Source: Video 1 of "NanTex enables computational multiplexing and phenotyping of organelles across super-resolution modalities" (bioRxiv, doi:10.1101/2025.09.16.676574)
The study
The authors train a neural network, NanTex, to split a single-channel grayscale image containing several structures into separate channels using fine texture, and test it on several microscopes, including live-cell Airyscan.

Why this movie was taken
It is a live test in human U2OS cells. By its caption, the cells express doxycycline-induced GFP-ATL3 (ER) and are stained with LysoTracker Red (lysosomes), shown as one grayscale image. Unsure: the lower-right label reads "Vesicles", which also fits Video 2 (cells with only the ER marker mRFP-KDEL), so magenta may not be a lysosome dye signal. Layout: upper left, original grayscale image ("Ground Truth"); upper right, network output (ER green, vesicles magenta); lower left, ER output alone; lower right, vesicle output alone. The last three panels are computed, not separately recorded. 20 frames; acquisition was about 260 ms per frame, but no clock is printed. Scale bar length is not known here.

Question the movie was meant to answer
How do the two computed channels compare with the original image, and how do the structures in each behave over time?

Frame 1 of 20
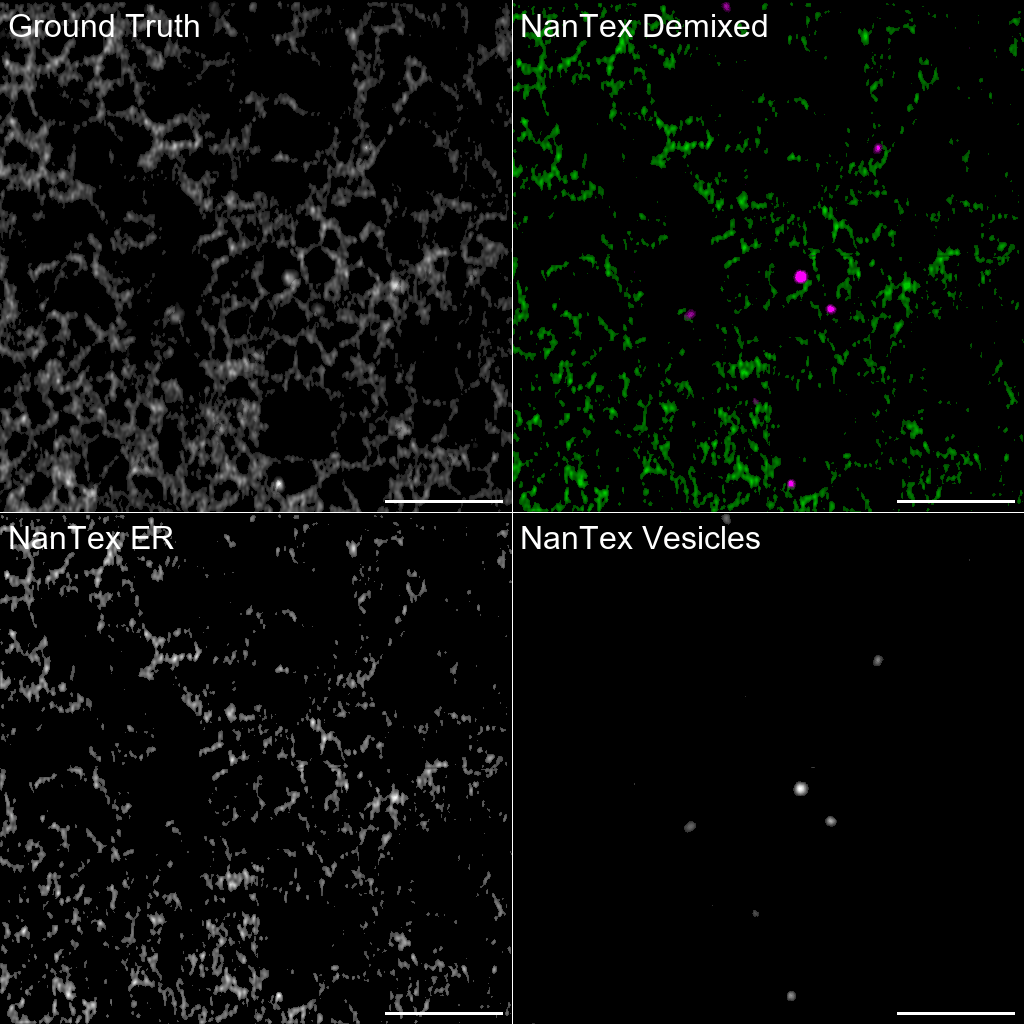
The system is the peripheral endoplasmic reticulum (ER) of a living U2OS cell, together with small vesicles scattered through it. In other work, ER tubules are extended along microtubules and fused by atlastin GTPases such as ATL3, giving a network of three-way junctions that keeps remodelling. If the caption applies, GFP-ATL3 marks this membrane and LysoTracker accumulates in acidic lysosomes, which often move along microtubules and touch the ER. The "Vesicles" label leaves that identity open. With both structures recorded in one grayscale image, the test is whether texture alone can separate them, and whether each can then be followed over time.

At the start, the ER looks like an intact network: tubules enclose polygons right of centre and pack into a denser mesh at lower left. The ER-free gaps probably hold other, unlabelled organelles or lie where the ER leaves the focal plane. About half a dozen compact vesicles are assigned, the brightest beside a polygon's tubules, as expected for organelles threaded through the ER.

The ER output breaks tubules that are continuous in the original, so these gaps reflect lost faint signal, not ER fragmentation. One bright spot right of centre goes to ER alone, and another near the bottom appears in both outputs, so its identity is ambiguous.

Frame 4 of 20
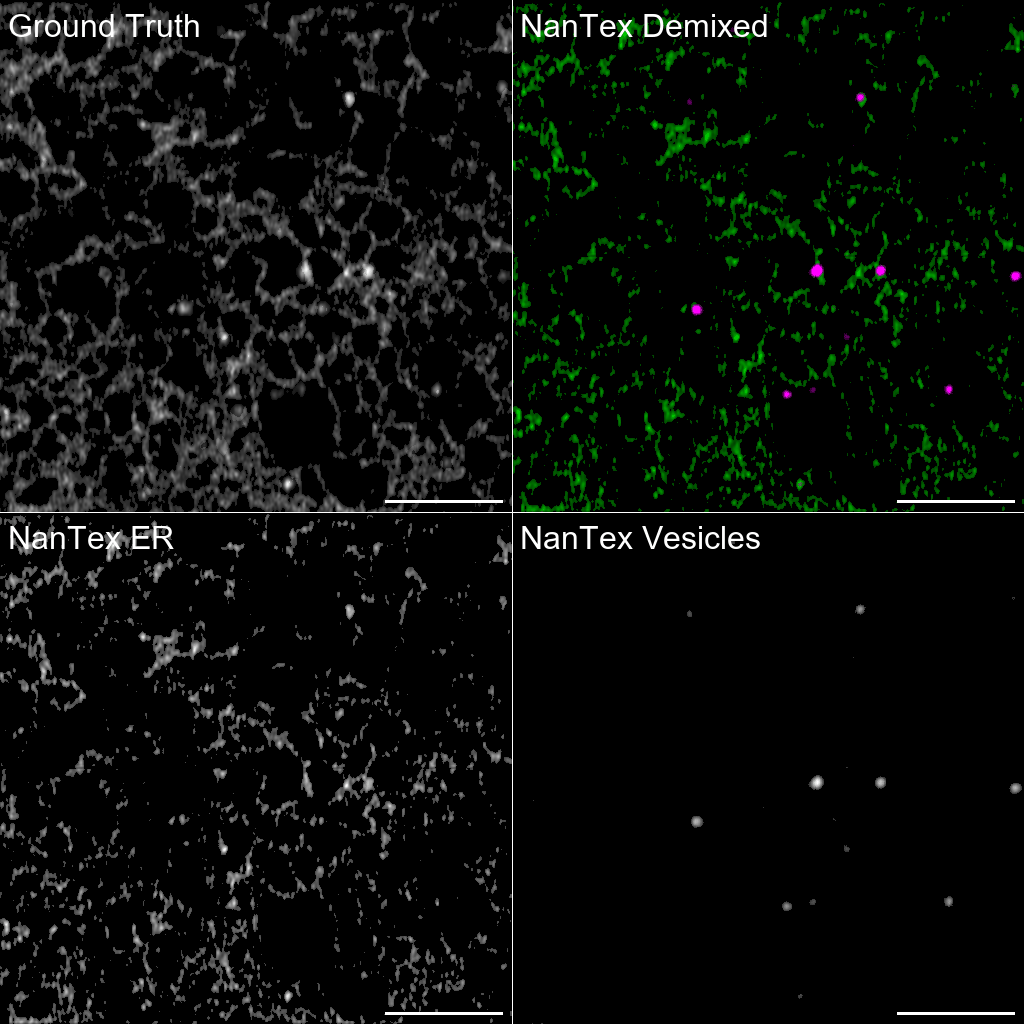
The ER rearranges while staying connected. Tubules right of centre redraw their polygons and a branched stretch at upper left thickens into a compact patch, which fits tubules sliding, extending and fusing, though the steps are too coarse to catch individual fusions. The large round ER-free gap below centre persists as the mesh around it changes, so it is probably kept open by an unlabelled organelle or vacuole rather than by chance tubule spacing.

The vesicles behave differently from one another. One at upper right moves nearer the top edge at each step while wandering from side to side, which could be microtubule motor transport but is not a straight run. The one in the left-of-centre gap barely moves, perhaps tethered or confined. The brightest shifts by about its own diameter, then stays against a tubule.

The right-of-centre spot first given to ER alone is now called a vesicle. The bottom spot is called a strong vesicle in frames 2 and 3, then nearly drops out of that output in frame 4 while staying bright in the original, so the loss is reassignment, not disappearance. Each frame's vesicle output is scaled to its own strongest call, so its brightness compares vesicles within a frame better than between frames.

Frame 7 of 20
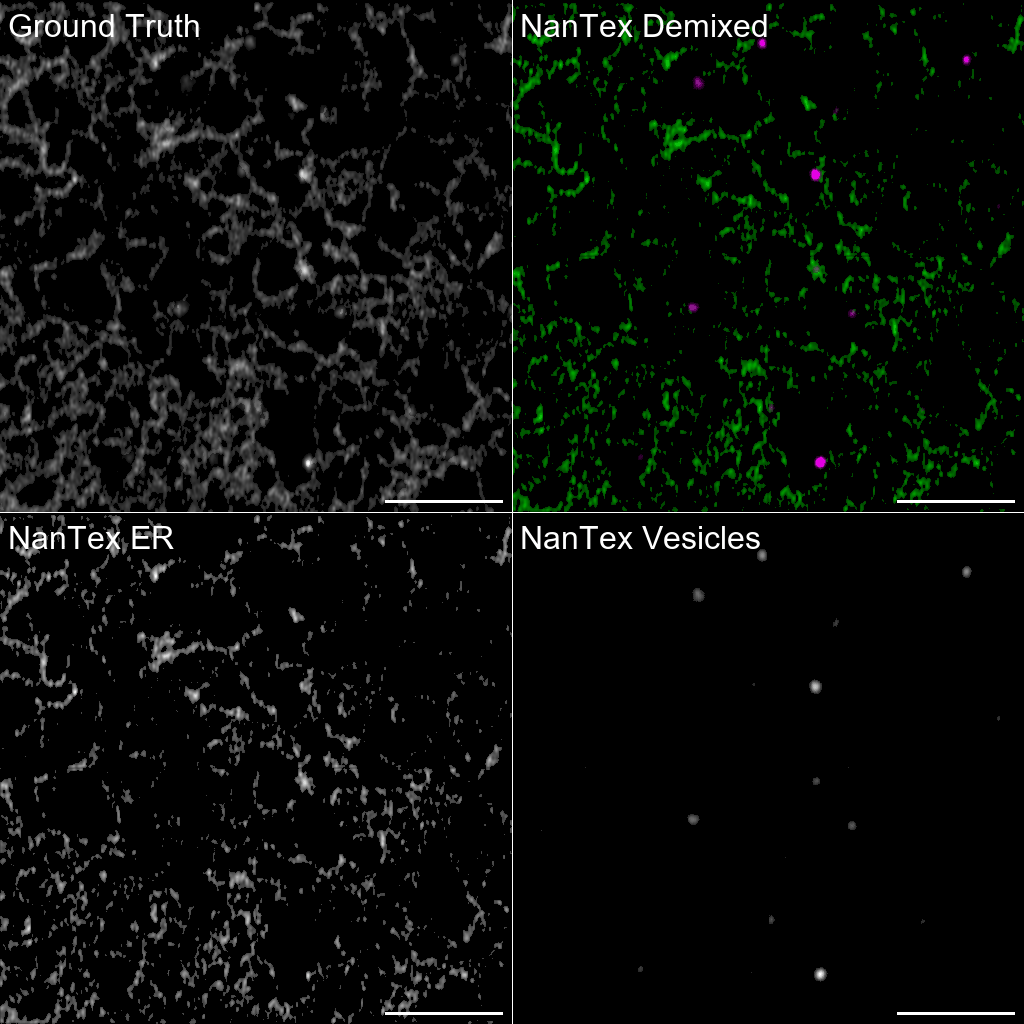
The vesicles now show mixed motility beside an ER that keeps remodelling. The right-of-centre vesicle steps slightly away, then moves toward the brightest one. It may then continue past it to the spot now above, since both longer steps head upward, which would fit a motor-driven run. The last step is nearly twice the one before, however, so that spot could be a different vesicle. The left-of-centre vesicle stays put, and the upper-right one can no longer be followed, so its transport toward the edge remains unproven.

The bottom spot shifts back and forth, then moves into the lower end of the large ER gap. The gap has also narrowed by about a fifth and lengthened, which weakens my idea of an organelle or vacuole holding it open; tubules are probably just rearranging around cytoplasm.

Clear of the mesh, that spot is called a strong vesicle, whereas the brightest vesicle, still touching its tubule in the original, shifts mostly to the ER output. ER contact might explain this, but not simply: the brightest was called a strong vesicle in frames 5 and 6 against the same tubule, and the bottom spot was in frame 3 with ER beside it. The upper-left ER patch persists.

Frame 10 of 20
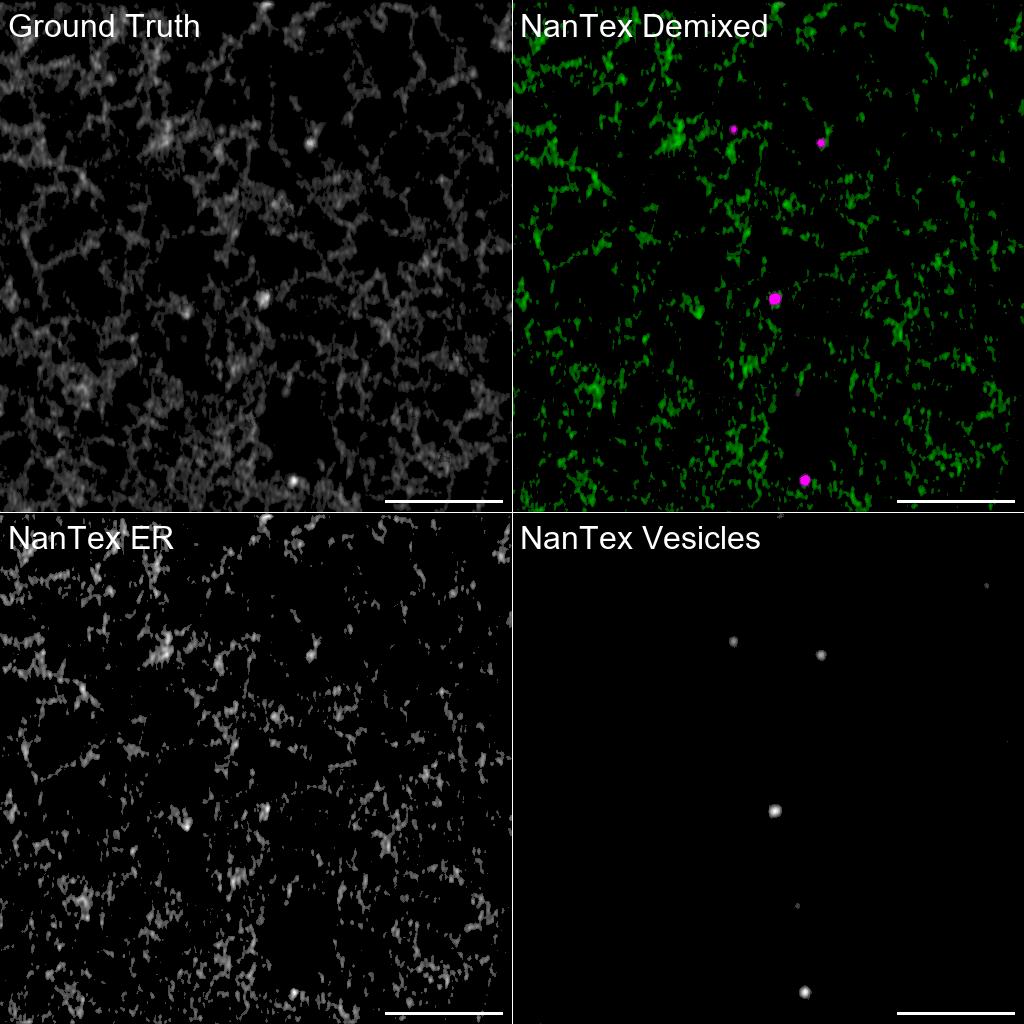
The ER keeps exchanging tubules while its connected mesh survives. The ring beside the brightest vesicle is still outlined in frame 8, opens in frame 9 and is gone in frame 10, probably as tubules slide or retract, whereas the dense upper-left patch persists. The large gap is still somewhat narrow in frame 8 and wide again in frames 9 and 10, so its narrowing was brief and an unlabelled organelle there remains possible.

The upper vesicle first drifts back toward the centre, so the sustained motor run I suggested is not supported. A second vesicle is visible above it in the original in frames 8 and 9, although in frame 9 the network gives it mainly to ER. The spot that appears between their positions in frame 10 is nearer this neighbour's last position, so it is more likely the neighbour coming down than the first vesicle reversing. Likewise, two vesicles beside the dissolving ring give way to one that jumps down and left, so its identity is uncertain. The bottom vesicle shuttles along the gap's lower edge, as if confined.

Vesicle calls rise, then fall to four clear ones, without matching gains and losses in the original. The left-of-centre vesicle stays put but passes to the ER output as its signal becomes a clump, possibly where ER membrane meets it.

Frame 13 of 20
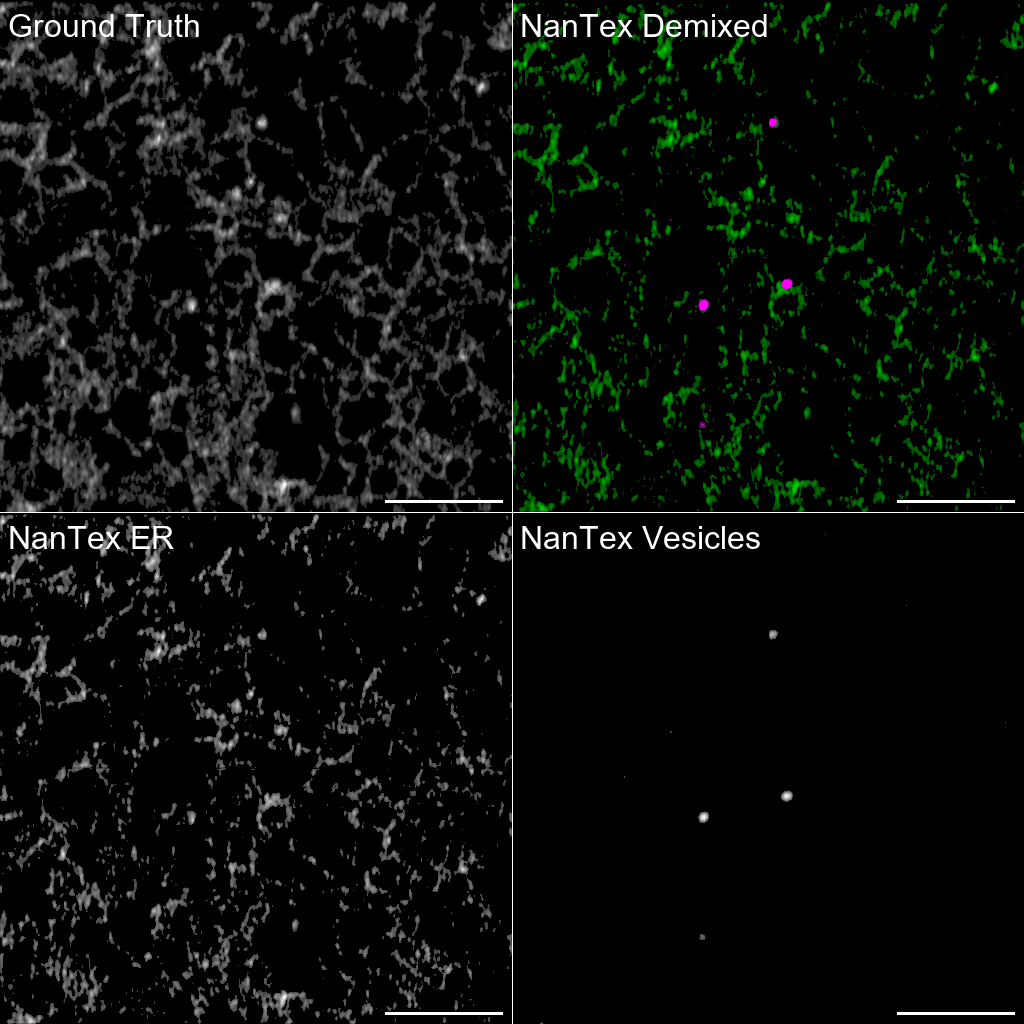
The ER keeps redrawing its polygons between frames while the mesh stays connected, which still fits tubules sliding and fusing. In the latest frame a small ring of ER lies directly beneath the central vesicle. That vesicle takes one short step up, then nearly stops, so it may be held at the membrane, though the ring is too new to call a stable contact.

The upper vesicle runs up and left, then is found lower again; if it is one organelle, it reversed, as cargo with opposing motors can. The left-of-centre vesicle dims and recovers in place, suggesting a small shift in focus rather than loss.

Two faint bodies in the large ER gap move down together, then only one elongated body is seen, so the gap is not empty; fusion is not shown.

The bottom vesicle, bright against the gap's edge, passes to the ER output, while the central one beside its ring remains a vesicle. ER contact alone therefore does not explain the misassignments.

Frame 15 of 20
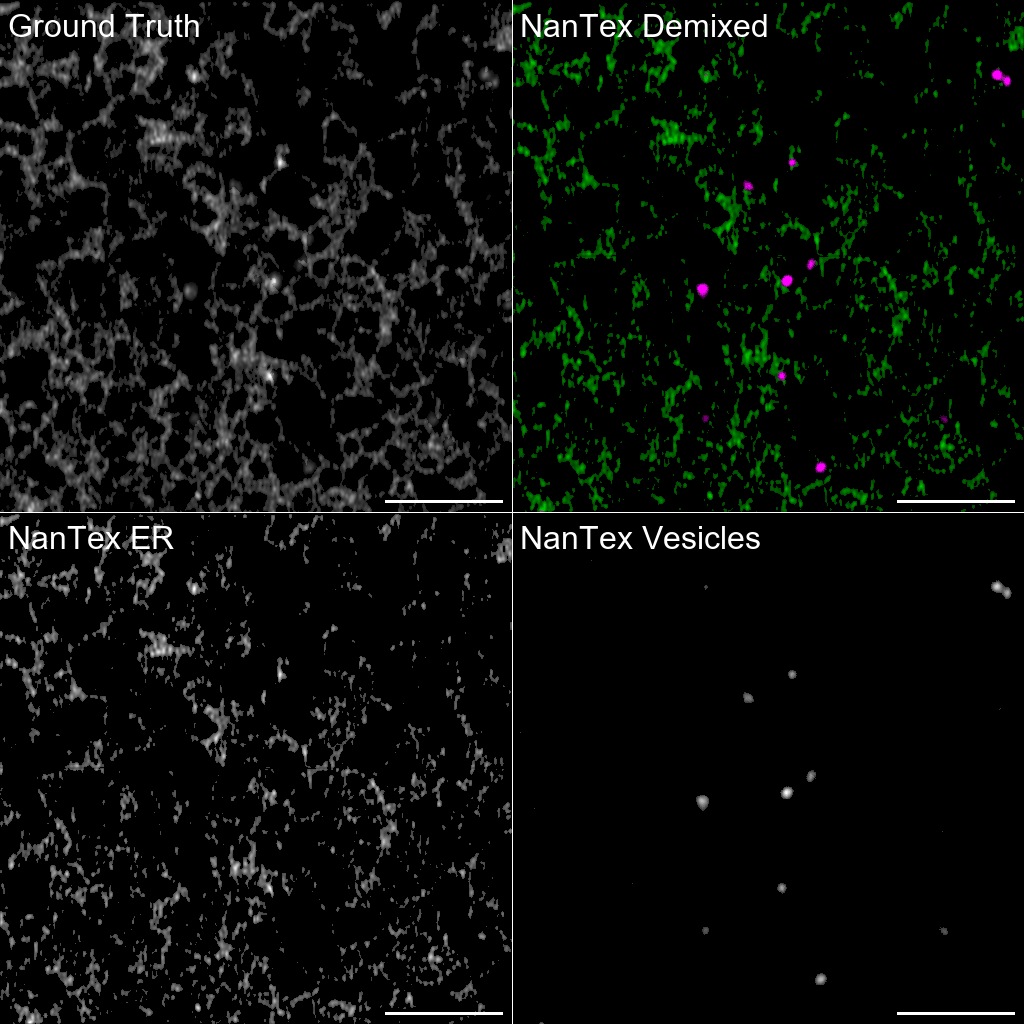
The ER keeps redrawing its mesh without losing connectivity. The ring under the central vesicle lasts: it is still closed but flattened and joined by a new side tubule in frame 14, then reappears in the same place as a wider loop with narrow breaks in frame 15. The central vesicle hardly moves and stays at the ring's upper edge throughout, so it could be attached to that membrane or confined beside it. The dense upper-left patch persists.

The body in the large gap makes a long step downward and then slows near the floor. This could be a brief motor-driven run or movement through open cytoplasm. In frame 15 a thin tubule borders the gap on the left, narrowing it, and a bright vesicle sits at its upper-left edge. The left-of-centre vesicle shifts up about one diameter, stops and blurs, probably leaving focus. At upper right, two vesicle signals end up side by side, but neither contact nor fusion is shown.

Two upper vesicles are visible together in frame 14, so the reversal I suggested earlier may have been two organelles alternately detected.

Vesicle calls rise from four to about ten, partly through reassignment: the gap body passes from ER to vesicle, and the central vesicle goes to ER for one frame and returns. The counts therefore do not measure vesicle formation.

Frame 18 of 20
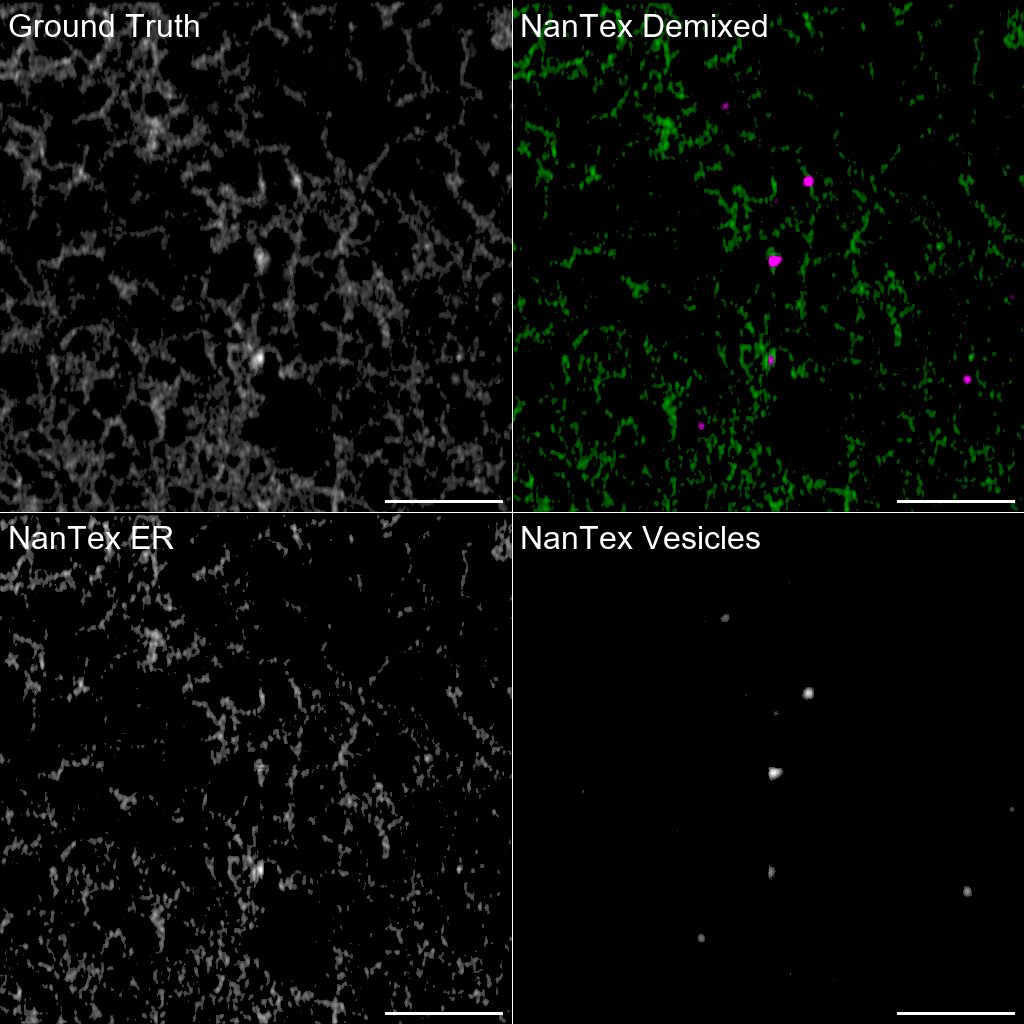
The ER keeps reshaping its mesh around a moving set of vesicles. The thin tubule bordering the large gap on the left is gone after one frame and the gap broadens, as if neighbouring polygons merged, while the upper-left patch persists. So much of the mesh changes per step that the displayed frames may be further apart than 260 ms, although faint tubules dropping in and out of the image would add to the change.

The bright vesicle at the gap's upper-left edge steps up, down and up again, so it looks confined rather than transported. The upper vesicle drifts rightward twice, then turns back beside a tubule.

The left-of-centre vesicle holds still, then vanishes from the original too, so it left focus or moved away. A neighbour appears between it and the central vesicle, then one elongated body remains above them. That body could be either vesicle or both overlapping, so my tethering idea for the central one is weakened.

The central vesicle goes largely to the ER output for two frames while bright in the original, again reassignment. So does the gap body in frame 16: it is still present at the gap's floor, beside ER, but is given to ER alone. In frame 17 it stands clear of the mesh and is called a strong vesicle, and in frame 18 it is gone from the original, probably out of focus.

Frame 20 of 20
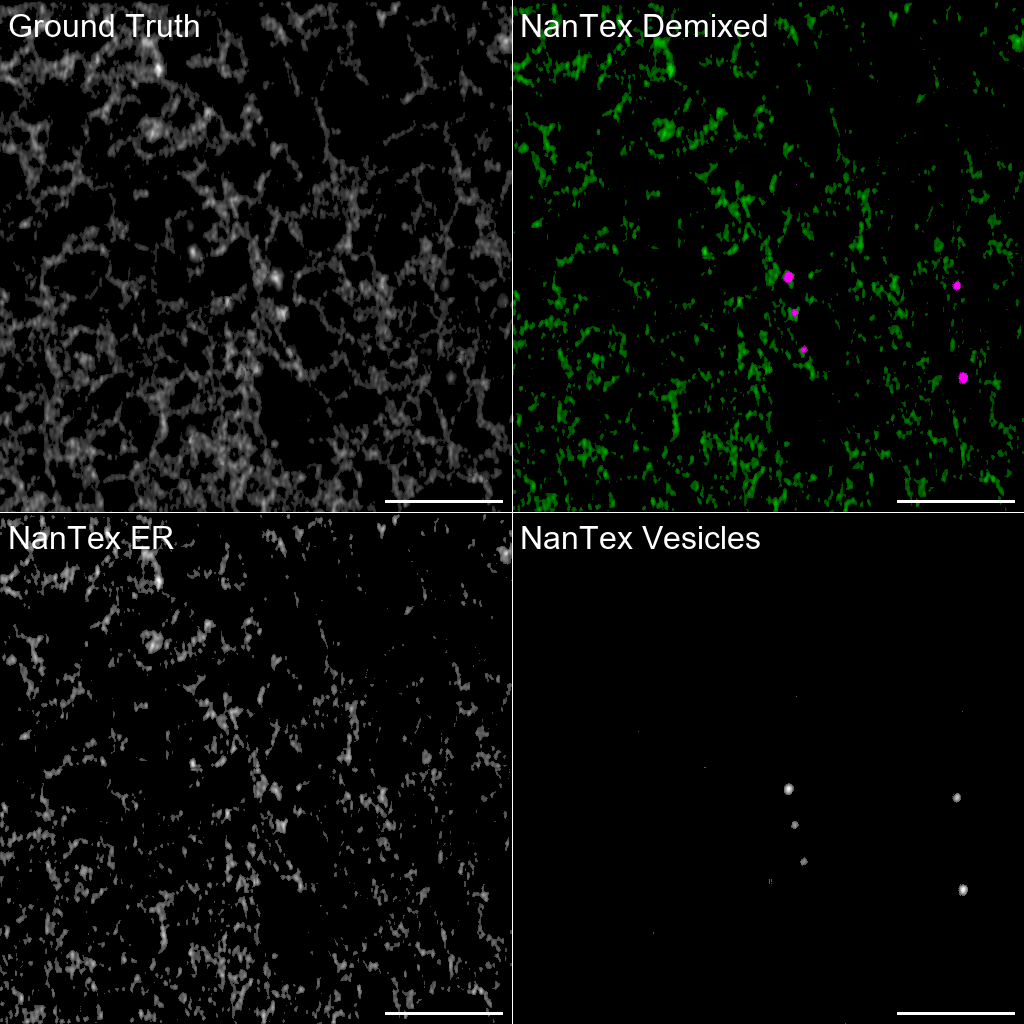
The ER ends the movie still connected but rewired. Two denser mesh patches right of centre appear for one frame and then open out, which fits tubules crowding and spreading. The upper-left patch thins, then returns as a ring-like clump, and the large gap narrows but survives.

The elongated vesicle above centre steps down and right, then holds still, while the one below it shifts only slightly: short steps and pauses rather than sustained transport. The bright vesicle at the gap's edge shifts by less than its own diameter, then is no longer at its place in frame 20. Two dimmer bodies lie nearby, one at the gap's left edge and one on the tubule above the gap, so it may have moved and dimmed, or left focus while others came into view. The upper vesicle probably steps down before it is lost. A faint right-hand body stays put throughout.

That faint round body is strongly called a vesicle in frame 20, while a brighter compact spot newly isolated at left goes mostly to ER. Assignment therefore does not simply follow brightness, and neither output alone can establish a vesicle's fate or, without an independent marker, its lysosomal identity.

